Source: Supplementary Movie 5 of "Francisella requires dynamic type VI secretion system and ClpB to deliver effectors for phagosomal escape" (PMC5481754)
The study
The authors use live-cell fluorescence microscopy and mutants to study the type VI secretion system (T6SS) of Francisella novicida, an intracellular bacterial pathogen, and the general-purpose unfoldase ClpB.

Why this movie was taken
To follow a T6SS sheath protein and ClpB together in the same bacteria. The strain is F. novicida U112 iglA-sfGFP clpB-mCherry2, with no gene deleted. Left panel (labelled IglA): GFP channel, IglA-sfGFP, a sheath component. Right panel (labelled ClpB): mCherry channel, ClpB-mCherry2, same field. Both are shown in grey. Bacteria are described as imaged on agarose pads at 37 °C. Each panel is 3.3 x 3.3 µm; no scale bar is visible in the frames seen. Ten separate example series are played one after another, numbered at lower left; the clock at lower right runs 0 to 300 s and should restart with each series. The description says 20 frames per minute, but 110 frames for ten series suggests 11 frames each, about 30 s apart; this is unsure.

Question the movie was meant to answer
How are IglA and ClpB each distributed in the bacteria over time, and how do the two signals relate in place and time?

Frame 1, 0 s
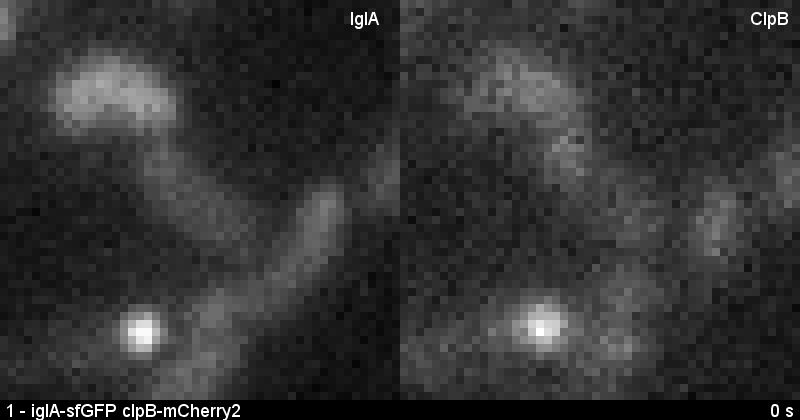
*Francisella novicida* uses its T6SS inside host cells, where the system is needed to escape the phagosome. In T6SSs generally, a sheath polymerizes in the cytoplasm around an inner tube, from a baseplate anchored in the envelope. Contraction drives the tube outward, and an unfoldase, ClpV in many species, then takes the spent sheath apart so its subunits can be reused. IglA, paired with IglB, builds the *Francisella* sheath. *Francisella* lacks a canonical ClpV, so the question is whether ClpB, a hexameric AAA+ unfoldase better known for rescuing aggregated proteins, meets the sheath, and at what stage.

At the start, most of the bacteria hold IglA as a dispersed cytoplasmic pool, at levels that differ from cell to cell. One cell instead has gathered IglA into a single compact focus, and the rest of its cytoplasm is dim, as expected if assembly has drawn down the free subunits. ClpB is concentrated at the same spot. That pairing probably marks a contracted sheath already engaged by ClpB, but one frame cannot exclude an extended sheath seen end-on or a protein aggregate. ClpB elsewhere is weak and uneven: a neighbour's faint local enrichment has no matching IglA focus, so ClpB may also gather on other substrates, although the signal there is close to noise.

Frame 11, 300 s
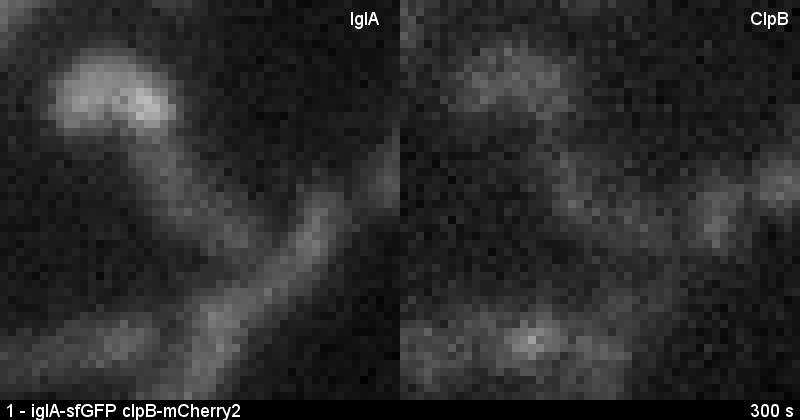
A second cell now runs through a whole sheath cycle, and ClpB joins only when its sheath shortens. In the middle cell IglA is dispersed at 90 s and condensing into a focus by 150 s. By 180 s it forms a clearly elongated sheath, nearly twice as long as wide, and the cytoplasm has drained, yet ClpB shows no matching enrichment. By 210 s IglA is compact and ClpB is focused on it; both stay at 240 s. At 270 s ClpB has left and only a faint IglA remnant persists, and by 300 s IglA fills the cell again. The shortening fits contraction, although tilting could mimic it, so ClpB probably recognizes the contracted sheath.

The first cell shows the disassembly half: its IglA focus fades by 60 s and is dispersed by 90 s, while its cytoplasm brightens slightly, so subunits return to the pool rather than merely bleach. That makes the earlier alternative of a stable aggregate unlikely. A weaker ClpB focus lingers there to 300 s without an IglA focus, perhaps on another substrate such as aggregated protein.

Beside it, a third cell makes a small IglA focus at 120 to 150 s. ClpB brightens there at 180 s, just as that focus fades, and is gone by 210 s, probably a small sheath run through the same cycle.

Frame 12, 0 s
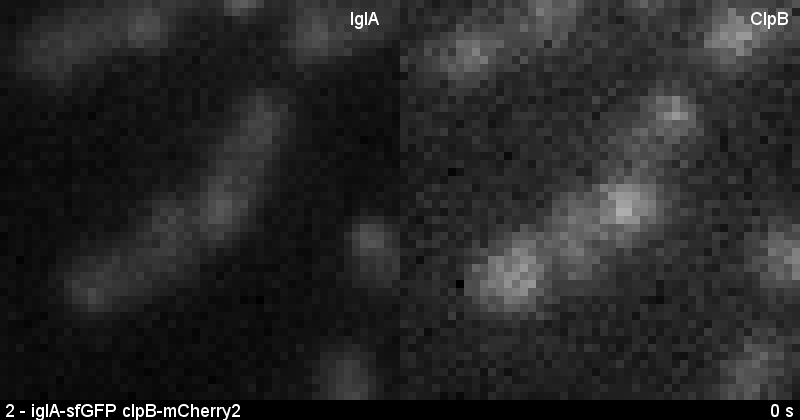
The second series opens on different bacteria, so the change from the last frame is not a response over time. Here the cells hold IglA mostly as a dispersed pool, and none has the compact focus with drained cytoplasm that marked an assembled sheath before. ClpB is nonetheless uneven. In the two cells lying end to end, probably recent sisters, it is enriched near the outer ends and most strongly at the inner end of one.

ClpB can therefore gather without an obvious sheath, supporting the earlier suspicion that it has other substrates. In *E. coli*, ClpB collects on protein aggregates, often at the poles, and the same may be happening here. The strongest ClpB patch overlaps a slight IglA brightening, which could be a small sheath or remnant, or simply cytoplasm crowded out by the nucleoid. Co-localization alone is thus weak evidence; the timing against a clear IglA focus matters more. Brightness cannot be compared between series, since display scaling may differ.

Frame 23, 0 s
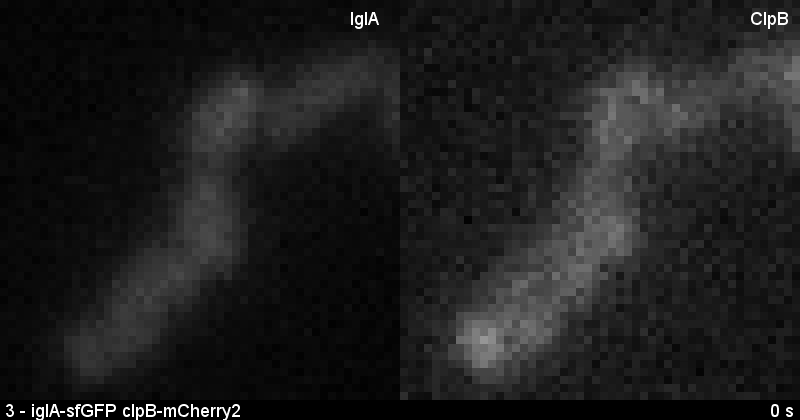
The second series repeats the order seen in the first, with ClpB arriving as the sheath shortens. In the lower of the two sister-like cells, IglA gathers into a focus near the shared end at 30 s and by 60 s forms a short elongated structure that drains the cytoplasm, with no matching ClpB. By 90 s IglA is a brighter, rounder spot and ClpB has begun to focus on it; ClpB is intense there at 120 s. That change fits an extended sheath contracting, though tilting could also shorten it, and the delay to peak ClpB suggests loading continues for tens of seconds afterwards. ClpB has already declined by 150 s, while IglA fades more slowly to a trace at 270 s as its cytoplasmic pool refills.

This cell's outer ClpB patch weakens sharply at 120 s and later recovers, so the sheath may briefly borrow from a mobile ClpB pool. The upper cell's inner ClpB patch never gains an IglA focus, which makes the sheath remnant I suggested there unlikely.

The third series begins with new bacteria: IglA is dispersed, and ClpB is mostly diffuse with one end enriched, so no sheath is evident yet.

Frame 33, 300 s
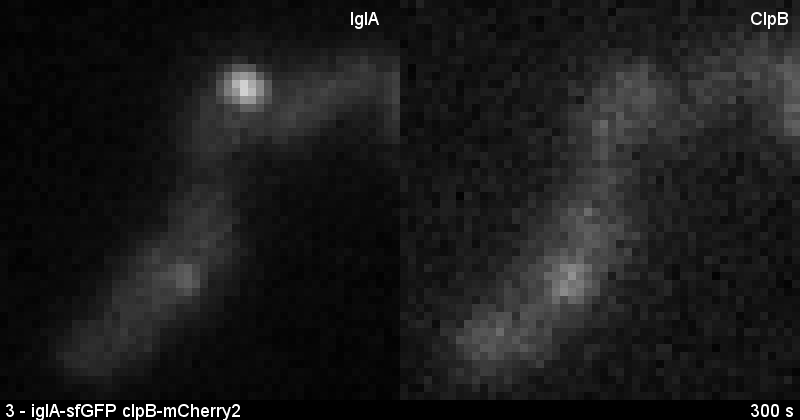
The lower cell assembles, probably contracts and then slowly dismantles a sheath, giving the clearest support yet for ClpB acting after contraction. At 60 s IglA forms an elongated sheath that drains the cytoplasm, while ClpB shows no matching focus. By 90 s IglA is one brighter, round spot toward the sheath's inner end, and ClpB is concentrated on it. Contraction may expose sites hidden in the extended lattice, a mechanism known for ClpV in other species. By 150 s both foci are weaker and the IglA pool is returning; a faint trace of both remains at 300 s.

The upper cell follows, with an elongated sheath at 150 s and a rounder focus by 210 s. Its ClpB enrichment is modest, and its IglA focus stays bright at 300 s, perhaps because less ClpB means slower disassembly. ClpB was already somewhat enriched at that pole before the sheath appeared, so recruitment is less certain there.

The lower cell's polar ClpB patch starts fading before ClpB joins the sheath and dims further as it loads, so this cell neither confirms nor excludes the earlier borrowing idea.

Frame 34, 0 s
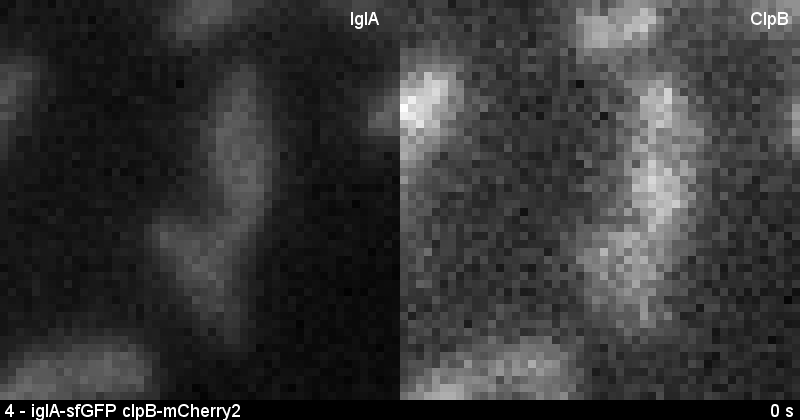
The fourth series starts with new bacteria in the resting part of the cycle: every visible cell holds IglA as a dispersed pool, with no compact focus and no drained cytoplasm. Sheath subunits therefore seem to be available but not yet assembled, although a very small or just-starting sheath would be hidden in the pool.

ClpB is again less even than IglA. The upper of the two touching central cells has a patch in its half nearer its neighbour, plus a weaker enrichment toward the far end, while the lower cell is more uniform. The cell cut off at the left edge is rich in ClpB without a matching IglA focus, so it may simply contain more ClpB or be holding it on other substrates. Such patches before any visible sheath repeat the earlier pattern and set the baseline here: sheath recruitment would be convincing only if ClpB rises above it, at a new IglA focus.

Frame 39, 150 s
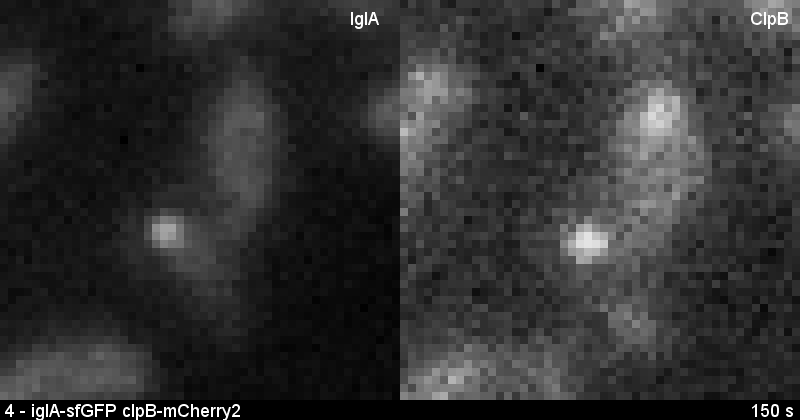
The lower central cell assembles a sheath and then brings ClpB to it, in the cleanest test so far because this pole had no strong ClpB patch beforehand. IglA gathers there by 30 s and brightens by 60 s while the cytoplasm drains, so subunits are still joining the structure. ClpB stays dispersed through both frames, then is sharply focused on the sheath at 90 s; the small offset between the two matches a shift between channels seen in whole cells. An abundant IglA assembly is therefore not enough to recruit ClpB, and contraction probably supplies the missing signal. This sheath looks round throughout, perhaps because it points toward the viewer, so contraction cannot be seen.

By 150 s the IglA focus has dimmed and its cytoplasmic pool is starting to return, consistent with disassembly while ClpB remains bound. The upper and bottom cells show shifting ClpB patches but no IglA focus, so those patches probably reflect other substrates or crowding.

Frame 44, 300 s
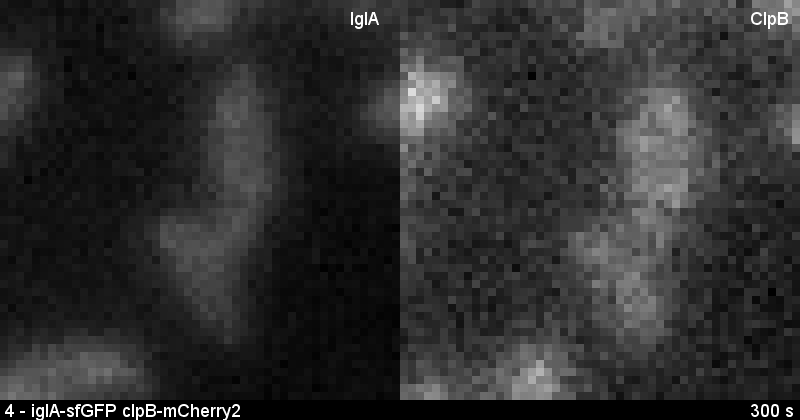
The lower cell finishes taking its sheath apart and recovers its free IglA, completing the cycle that began by 30 s. Its IglA focus drops sharply between 150 and 180 s and is only a trace at 210 s, while IglA refills the cell to roughly its neighbour's level by 300 s. Subunits thus seem to be returned rather than destroyed, which fits ClpB's known inability to pass unfolded proteins to the ClpP protease.

ClpB leaves just as quickly: its intense focus at 150 s is a weak enrichment by 180 s and later blends into the cell's patchy signal. ClpB is probably held there only while contracted sheath remains to be unfolded. Departure alongside its substrate fits ClpB driving disassembly, though timing alone cannot prove it. No new sheath forms before the series ends.

In the upper cell, ClpB patches shift between frames without any IglA focus, so they look transient and unrelated to a sheath. The left-edge cell keeps a steadier ClpB patch, perhaps on an aggregate.

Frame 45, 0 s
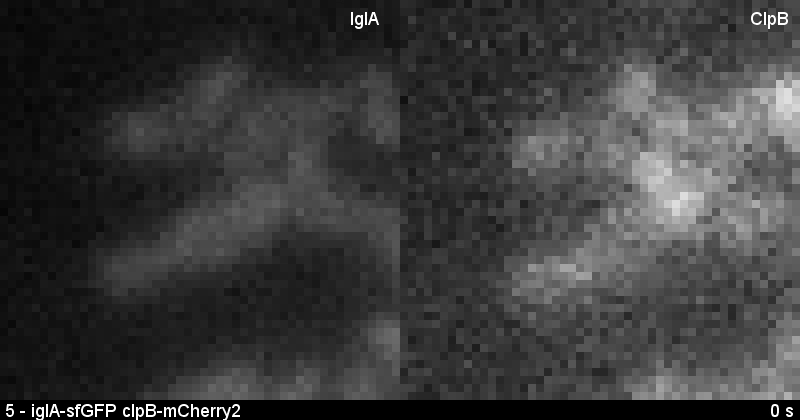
The fifth series shows new bacteria, so nothing here continues from the last frame. These cells also appear to be between sheath cycles: IglA is spread through each of them, with no compact focus and no drained cytoplasm, although a small or nascent sheath could be hidden where the crowded cells touch.

ClpB is again less even. The long central cell holds IglA almost uniformly along its length, yet ClpB is enriched toward its outer end and most strongly around its inner end, where it meets its neighbours. That patch cannot be assigned securely to one cell, and overlapping cells may add to it. Simple crowding by the nucleoid should also thin IglA at mid-cell, unless the large ClpB hexamer is excluded more strongly, so ClpB may instead be held on polar aggregates. In the upper left, both proteins brighten together at two spots, which fits crowding or two short cells better.

Any sheath forming near the junction would be a weaker test of recruitment, because ClpB is already high there.

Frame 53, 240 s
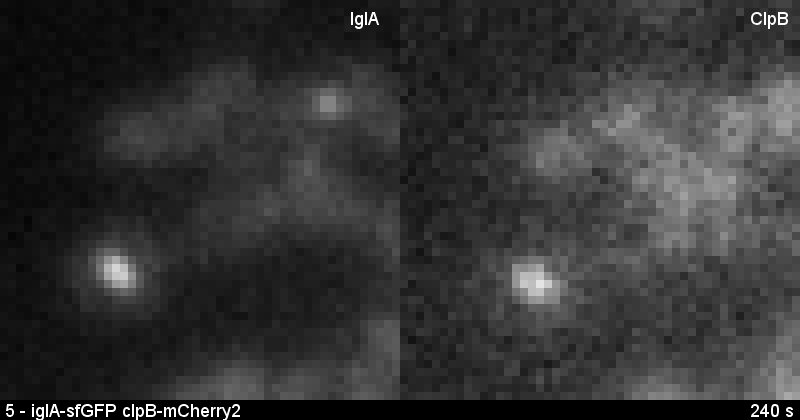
The long central cell builds a sheath at its outer pole, away from the ClpB-rich junction, and ClpB again joins only after much of the IglA has assembled. IglA is still dispersed at 90 s, forms a small polar focus by 120 s, and by 150 s is much brighter and slightly elongated across the pole while the cytoplasm drains. ClpB has no matching focus at 150 s, but is concentrated on the sheath by 210 s and more sharply by 240 s, as the cell body loses ClpB signal. Contraction probably triggers this, although IglA becomes only slightly more compact and its shortening is not resolved. The sheath remains bright, so disassembly is not yet evident.

At 90 s, ClpB briefly gathered in this cell's outer half without an IglA focus, then dispersed before joining the sheath. Such mobility weakens my suggestion of stable polar aggregates. A neighbour beyond the junction gains an IglA focus at 240 s without clear ClpB enrichment, as expected for a newly assembling sheath.

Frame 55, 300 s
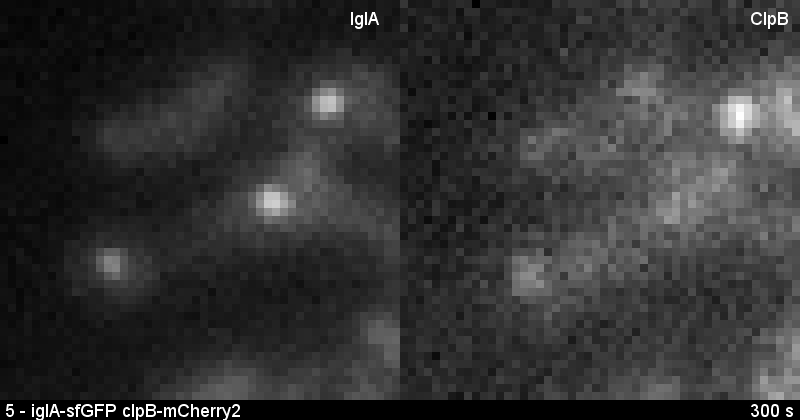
The long central cell is now dismantling its outer-pole sheath. The IglA focus dims at 270 s and again by 300 s, while ClpB stays concentrated there at 270 s and is much weaker by 300 s, when its signal is spreading back along the cell. As before, ClpB seems to leave as its substrate runs out.

The neighbour beyond the junction bears out the reading of its focus as a new sheath. Its IglA keeps brightening to 270 s without a distinct ClpB focus, then ClpB is intense there at 300 s. Recruitment is thus switch-like within one 30 s step, as a sudden contraction would produce, though its round focus shows no shortening.

A third IglA focus appears near the junction at 270 s and brightens by 300 s, with only the pre-existing diffuse ClpB around it. If it lies in the long cell's inner end, released subunits may already be feeding a new sheath at the opposite pole, but it could belong to an adjoining cell.

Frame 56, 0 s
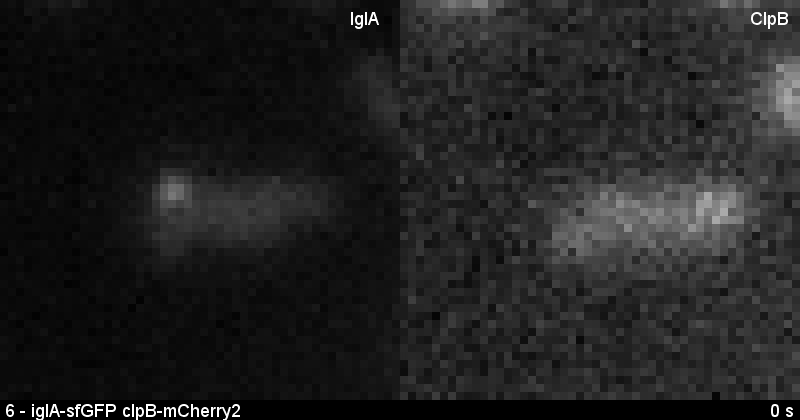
The sixth series opens on new bacteria, and its central cell is the first to start with an IglA focus that ClpB has not joined. The focus sits to one side of one pole, while the rest of the cell still holds a visible IglA pool, so only part of the supply is in the structure. ClpB is spread along the cell and is somewhat enriched at the opposite pole, where IglA is weakest.

This is probably a young sheath still adding subunits and not yet contracted. It could also be the remnant of an older one, since in the second series ClpB left before IglA had fully dispersed. A growing sheath should brighten and drain the pool before ClpB arrives, whereas a remnant should fade.

The opposite-pole ClpB cannot simply reflect crowded cytoplasm, which should enrich IglA there too. The neighbour at the edge is similar, rich in ClpB with only faint, dispersed IglA, so ClpB there is probably occupied with other work.

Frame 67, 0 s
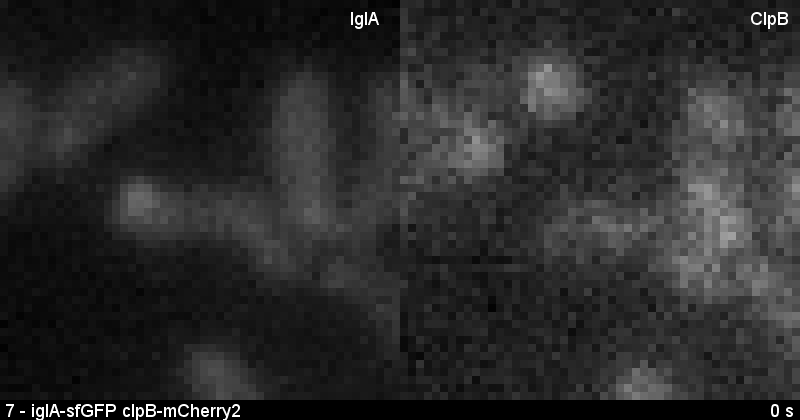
The central cell of the sixth series builds a new sheath at the pole that held the starting focus and apparently contracts it, with ClpB joining at that step. The starting focus fades by 60 s while the IglA pool persists, so it was more likely an old remnant than the young sheath I favoured. IglA gathers again at 90 s, and by 120 s it forms a bright, clearly elongated sheath slanting across the pole. The cytoplasm is drained, yet ClpB shows only modest enrichment there. By 150 s IglA is shorter and ClpB is intense on it. This is among the clearest shortenings so far, and it again links recruitment to contraction, not assembly.

Disassembly is slow, and ClpB stays for it. ClpB dips at 210 s but is strong again at 240 s and still focused on IglA at 300 s. IglA declines steadily from 180 s and more than half of its drained cytoplasmic signal has returned by 300 s, so subunits are being released although a bright focus remains.

The seventh series starts with new cells. One has a polar IglA brightening without matching ClpB, which could be a new sheath or a remnant. Another has ClpB at both ends but dispersed IglA.

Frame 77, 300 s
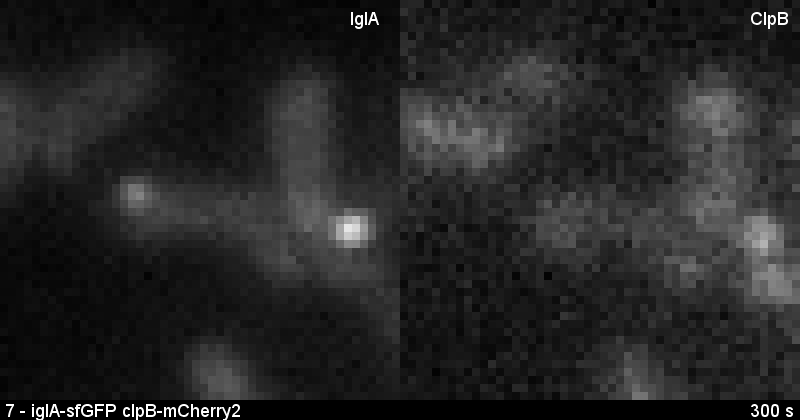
The cell whose pole was brightest at the start runs a nearly complete sheath cycle, giving one of the clearest separations of assembly from ClpB arrival. By 60 s IglA forms an elongated sheath slanting across that pole and its cytoplasm is drained, while ClpB stays diffuse, mainly inward of the sheath. By 90 s IglA is shorter and rounder, probably contracted, and ClpB is intense on it, leaving the cell body dim as if drawn from that cell's own pool.

Disassembly is slower. Both foci fade from 150 s as free IglA returns, and by 300 s ClpB is diffuse although an IglA remnant persists, perhaps a residue that ClpB handles poorly. The starting brightening could have been either a new sheath or such a remnant.

A neighbour near the junction gains an IglA focus at 240 s without distinct ClpB, then has a brighter one joined by ClpB at 300 s. Its contraction is unresolved. Elsewhere, ClpB patches shift without IglA foci.

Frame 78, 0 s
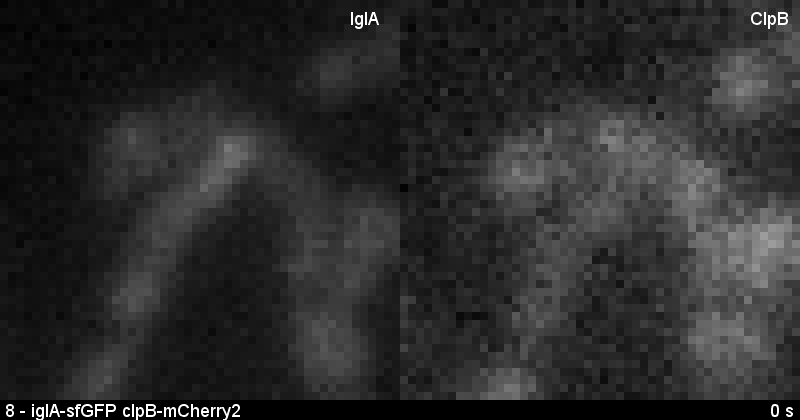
The eighth series opens on new bacteria, so the loss of the bright foci is not disassembly. These cells are mostly between sheath cycles, with IglA dispersed and no compact, ClpB-bound focus. The long cell is the one to watch: its IglA brightens toward the upper pole, stretched along the cell's axis, while the rest of its cytoplasm still holds a clear pool. This could be a sheath starting to assemble, but a weaker brightening at the opposite pole fits cytoplasm crowded out by the nucleoid equally well. Drainage of the pool into one pole would favour a sheath.

ClpB shows no distinct focus on that brightening. A small spot lies beside it, but it could belong to the touching neighbour. The two proteins also vary independently between cells: the long cell is IglA-rich with modest ClpB, whereas cells on the other side of the junction have more ClpB but dimmer IglA. ClpB abundance therefore does not simply track sheath supply.

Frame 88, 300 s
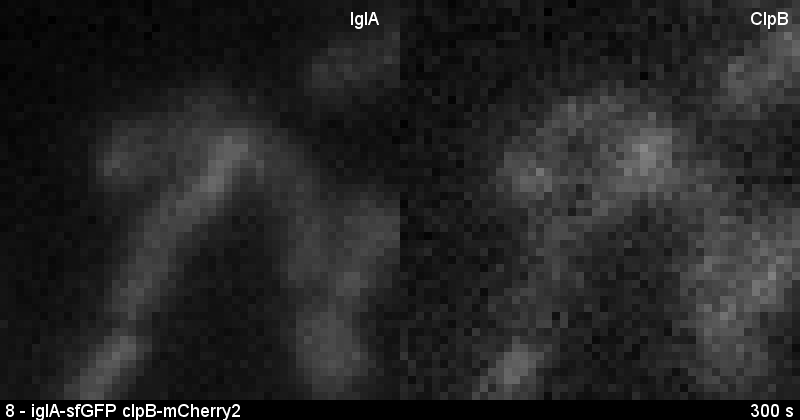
The cell that probably completes a sheath cycle here is the slender neighbour touching the long cell's upper pole, not the long cell I picked out. IglA gathers at that junction by 30 s and is slightly elongated at 60 s, while the neighbour's cytoplasm goes dark. The long cell keeps its pool and its mild polar brightening, so that brightening was probably crowding rather than a starting sheath.

ClpB is still spread along the neighbour at 90 s, when the sheath holds the most IglA. By 120 s it is intensely focused on the sheath, and by 150 s the neighbour's body has lost ClpB signal, evidence that recruitment draws on that cell's own ClpB. The sheath becomes compact only gradually, and the long cell's tip overlaps it, so its shape does not time contraction here. The order is still clear: assembly first, then ClpB within one 30 s step, then loss of IglA.

IglA is declining from 150 s and much weaker by 210 s, while ClpB remains to 240 s. By 300 s the IglA focus is gone, the neighbour's pool has refilled and ClpB is only diffusely enriched. The persistent ClpB patch in the lowest cell gains no clear IglA focus, only a slight brightening around 180 s.

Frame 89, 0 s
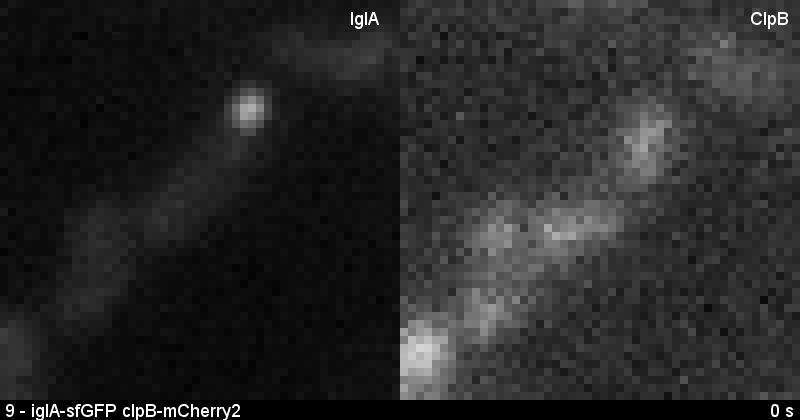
The ninth series opens on new bacteria, one already caught mid-cycle. The central cell has gathered much of its IglA into a bright, round focus at its outer pole, leaving a dim cytoplasm, so this is more likely a substantial sheath than a leftover like the one that opened the sixth series.

ClpB has not clearly joined it. Its enrichment in that half of the cell is broad and centred inward of the IglA focus, by more than the small channel shift seems to explain, and a second patch occupies the cell's other half where IglA is only dispersed. The sheath is therefore probably assembled but not yet contracted, appearing round because it is short or seen end-on. A contracted sheath that ClpB is just reaching is also possible. A sharp ClpB focus forming on IglA would favour either, whereas fading without one would suggest a remnant.

The cell at the lower left edge has the strongest ClpB but only faint, diffuse IglA, so ClpB there is probably on other substrates.

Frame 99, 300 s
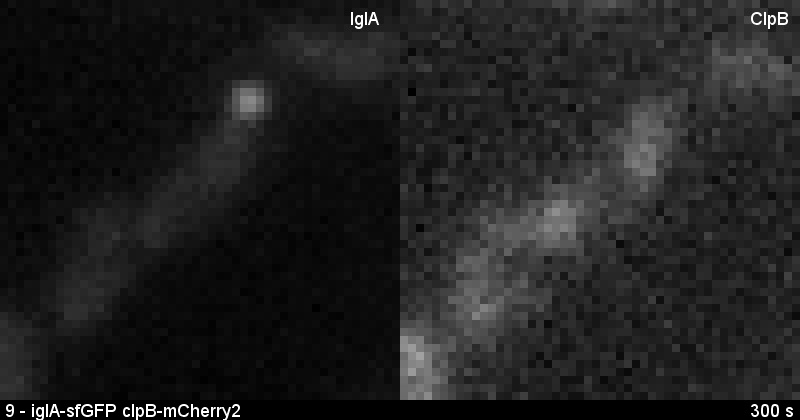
The central cell finishes building its polar sheath, probably contracts it, and recruits ClpB at that step. By 60 s IglA is brighter and elongated and the cytoplasm is nearly empty, while ClpB remains spread along the cell. At 90 s IglA is round and at its brightest, with ClpB newly focused on it. ClpB is much stronger by 150 s, when the cell body has lost signal, so it probably keeps loading after contraction from the cell's own pool.

IglA is already dimming by 150 s, and its pool returns from then on. By 300 s ClpB is again broad and inward of a persistent IglA focus, so it has left before the sheath material is fully gone. This end state closely resembles the start, so the dim cytoplasm I used against a leftover was weak evidence: the opening focus could have been a growing sheath or a remnant at a reused site. The ClpB-rich edge cell never gains an IglA focus.

